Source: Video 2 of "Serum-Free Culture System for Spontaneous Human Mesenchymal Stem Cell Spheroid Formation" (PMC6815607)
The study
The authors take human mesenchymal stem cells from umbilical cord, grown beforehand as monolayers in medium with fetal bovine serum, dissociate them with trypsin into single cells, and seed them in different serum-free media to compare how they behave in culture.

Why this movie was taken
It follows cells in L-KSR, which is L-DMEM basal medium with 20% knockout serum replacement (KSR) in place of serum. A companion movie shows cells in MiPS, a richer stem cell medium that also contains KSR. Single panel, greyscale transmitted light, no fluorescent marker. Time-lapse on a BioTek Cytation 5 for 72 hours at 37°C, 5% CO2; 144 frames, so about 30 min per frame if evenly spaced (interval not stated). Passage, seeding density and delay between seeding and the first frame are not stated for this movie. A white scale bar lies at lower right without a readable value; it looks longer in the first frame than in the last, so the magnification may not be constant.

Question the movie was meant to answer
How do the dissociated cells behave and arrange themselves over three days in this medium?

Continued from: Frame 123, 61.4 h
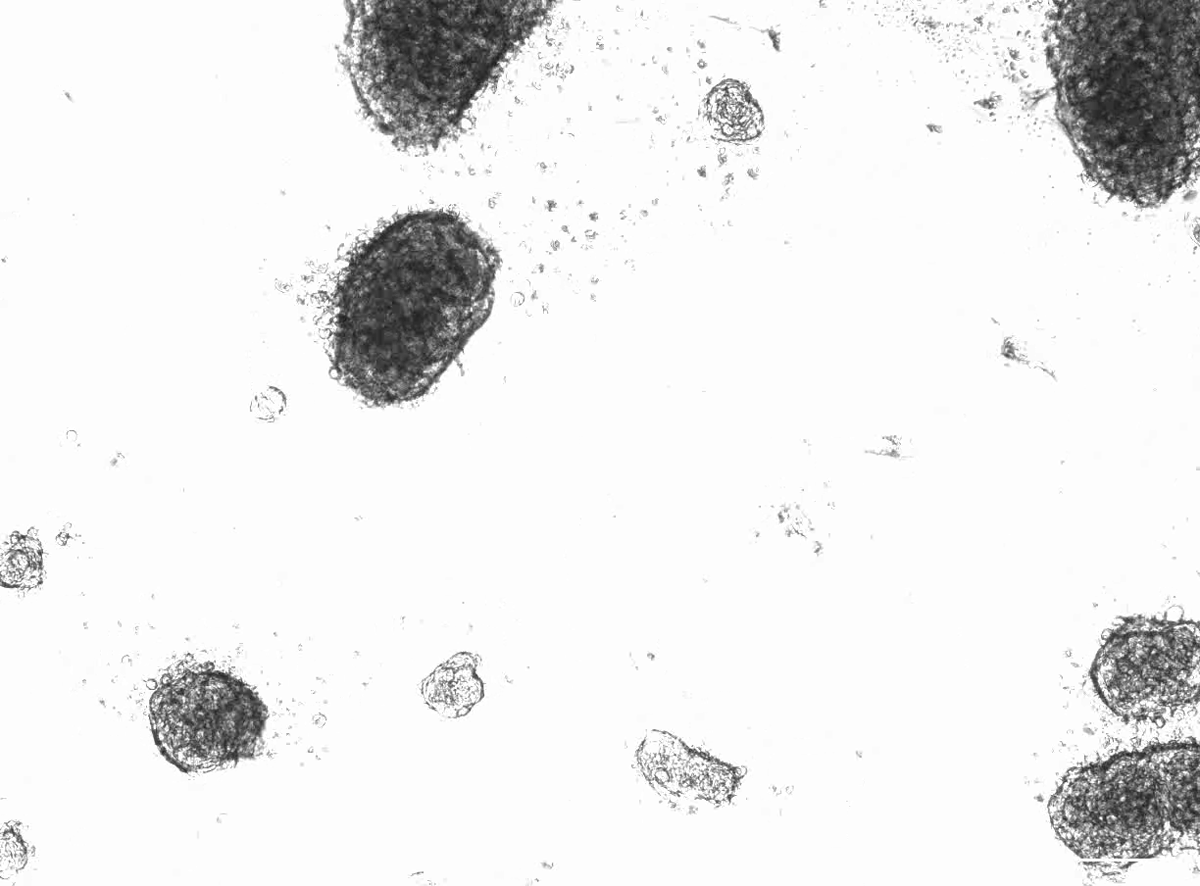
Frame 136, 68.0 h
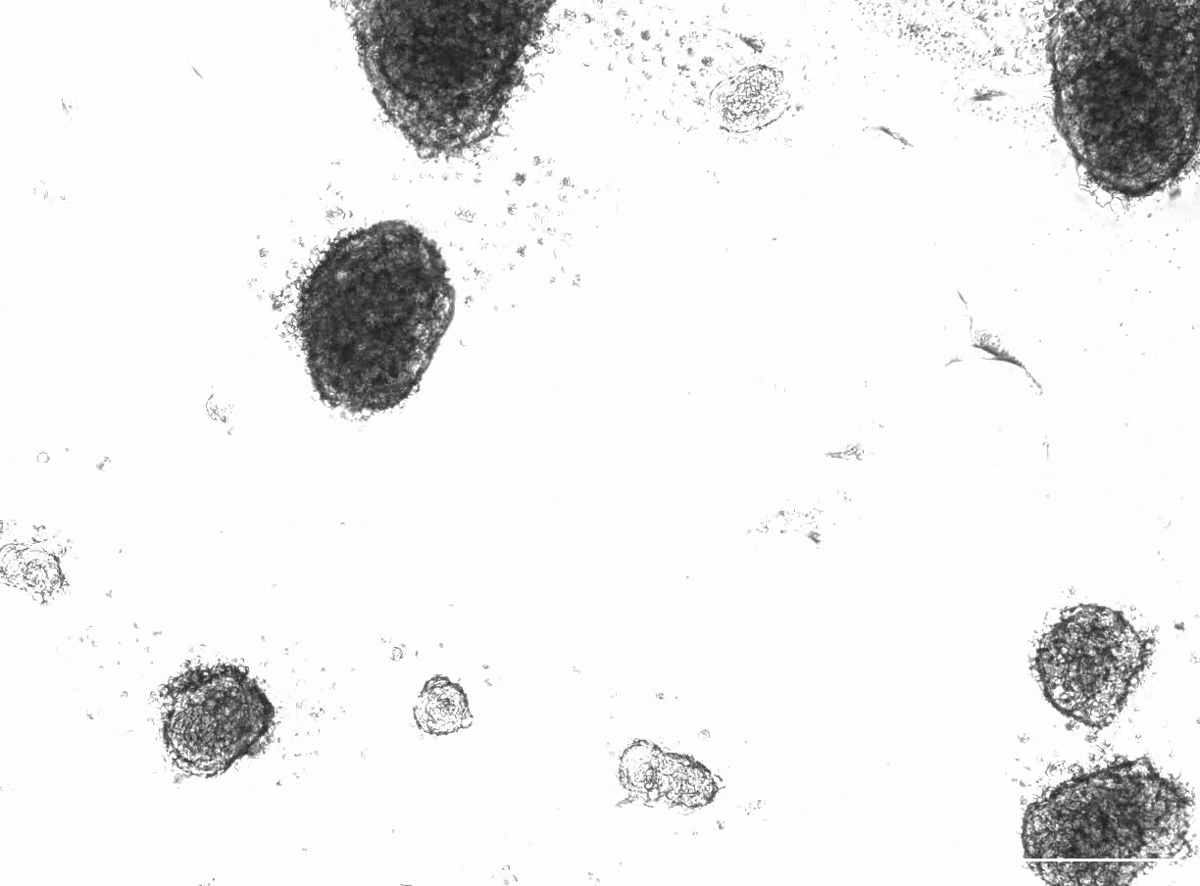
The few cells gripping the plastic now loosen and renew that hold, so integrin-based adhesion persists beside cohesion. The angular cell on the bare ground pales and rounds its body at about 63 to 64.4 h while the ends of two long processes stay in place. From 65.5 h the body darkens again, and by 67 h it is an elongated cell with long, tapered processes in several directions. Partial rounding and re-spreading between fixed tips favours a living mesenchymal cell over debris. A smaller body near the large mass stretches into a spindle by 68 h, and another angular body lies close to that mass, where fine straight processes project from its border. Probably these cells have built up enough adhesive matrix to pull against, from their own secretion or from adsorbed proteins.

The aggregates keep reducing exposed surface: the central oval shortens by about 6% at constant width, turns toward upright and loses its thin process by about 67 h, while the straight flank of the body above fills out. Near the lower edge, the oval rounds but stays apart from the fused body below, so proximity alone does not ensure fusion. The bean-shaped group becomes two-lobed, and two small aggregates look paler and looser, through relaxation, attachment, injury or focus.

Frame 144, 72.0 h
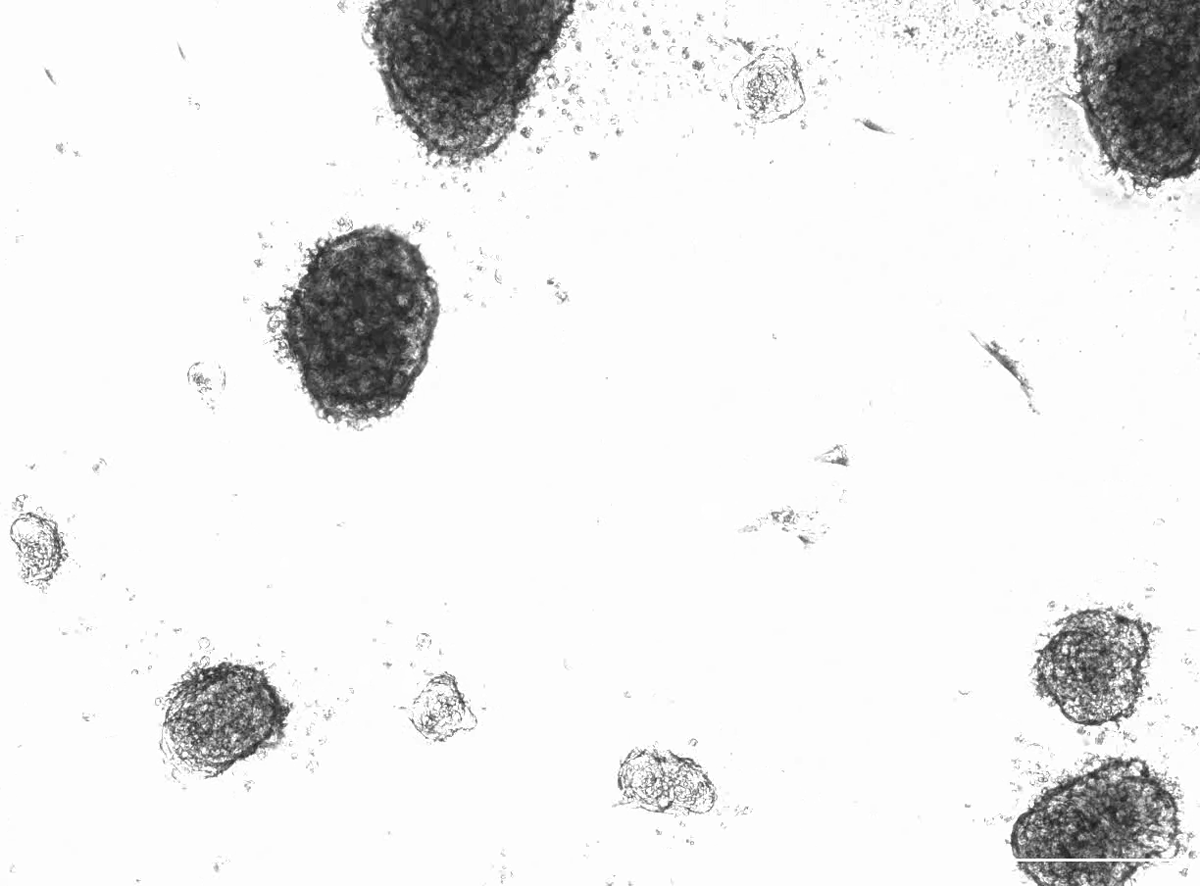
Cohesion is now only maintaining the finished aggregates. The central aggregate keeps a steady size and shape, about one and a quarter times as long as wide, so its upright look comes mainly from turning. It turns slightly and slides by a small fraction of its width, mostly by 69 h, while its neighbours stay put, which suggests that it is only weakly attached. A paler rim surrounds its dark interior, perhaps a flattened surface layer or simply a thinner edge. Round cells persist along its rough flank, so some remain poorly integrated or are being shed.

The branched cell behaves as a living, polarising mesenchymal cell. It draws in its side processes by about 70 h, then lengthens into a single-axis spindle between 70.5 and 71.5 h, as expected when Rho-driven contraction removes weak protrusions and integrin grips persist along one axis. Grip differs between cells: the spindle farther from the large mass is still there at 72 h, while the angular body close to that mass is gone by 69 h.

A small pale aggregate develops pointed corners, favouring renewed local attachment over simple relaxation. The lower oval and the fused body stay apart. After three days, compact aggregates dominate, with only a few spread cells; their internal viability remains unknown.

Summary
Dissociated mesenchymal stem cells organise through competition between cell-cell cohesion and grip on the plastic, and here cohesion largely wins. At 0 h nearly all cells are round, separate and crowded, and most still change places in the first half hour. Local clumps form, shift and sometimes reopen by 2–3 h, and distinct multilayered aggregates stand on cleared ground by 12 h. Between about 17 and 34 h groups merge, and their tethers to the plastic shorten or recoil, often abruptly, as expected if actomyosin tension overcomes weak integrin anchors. Recovering cadherins probably supply much of the cohesion, perhaps helped by fibronectin held between cells, although none was labelled; in placental stem cell spheroids N-cadherin rises and integrin β1 falls (PMC5431137). The central aggregate's outline shrinks by about 40% from 24.7 to 41.8 h, then only about 9% more by 72 h, as joined lobes lose their creases and the large aggregates become compact ovals. This droplet-like rounding fits cortical tension and cell rearrangement. Fusion is much slower than contact and sometimes reverses: a loose group opens by 55 h and closes by 57 h. From about 57 h a few angular or elongated cells are seen on the plastic, so anchorage persists as a minor route.

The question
In L-KSR the dissociated cells aggregate, merge and compact into multicellular bodies instead of rebuilding a spread monolayer. The movie answers this clearly for arrangement: compare 0 h (dispersed cells), 20.6 h (irregular sheets and clusters), 34.2 h (lobed masses), 49.3 h (denser bodies) and 72.0 h (compact ovals with a few spindles). It answers behaviour only partly. Individual cells cannot be followed inside the aggregates, and viability, proliferation, stem cell state and mechanism are not shown. The magnification is constant (the scale bar is merely invisible over bare ground), but movement out of focus and out of the field prevents a reliable count of cells lost. One field in one medium cannot show that KSR causes the aggregation. In the companion MiPS movie cells also aggregate, but broad flat sheets and spindle cells first spread on the plastic, so aggregation is not unique to L-KSR; density and optics differ too much for a numerical comparison.

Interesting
Tethers hold for hours, then fail within half an hour or so, notably at 23.7–24.2 and 27.2–27.7 h. Anchorage may therefore control when aggregates merge. I am fairly confident of the recoil, less so of its cause. Laser-cutting tethers, inhibiting myosin with blebbistatin, or coating the plastic with fibronectin would test it.

A round body on open ground gives way to a tapered, then branched cell between 56 and 59 h; the cell partly rounds at 64 h, re-spreads and is a straight spindle by about 71 h. A thinner spindle stays close to one spot from about 42 h. They may mark a subpopulation, or cells re-attaching once matrix has accumulated. That the branched one is a living cell is likely; its origin is unknown. Earlier imaging of sparsely labelled cells, with fibronectin staining and integrin blocking, would help.

Small specks and round cells surround the large aggregates and persist to 72 h, most densely near the upper ones. They could be shed dying cells, poorly cohesive cells excluded by sorting, or debris. I am unsure which. Viability dyes, caspase reporters and cadherin staining would separate these, and aggregate sections would show whether the interior is dying.

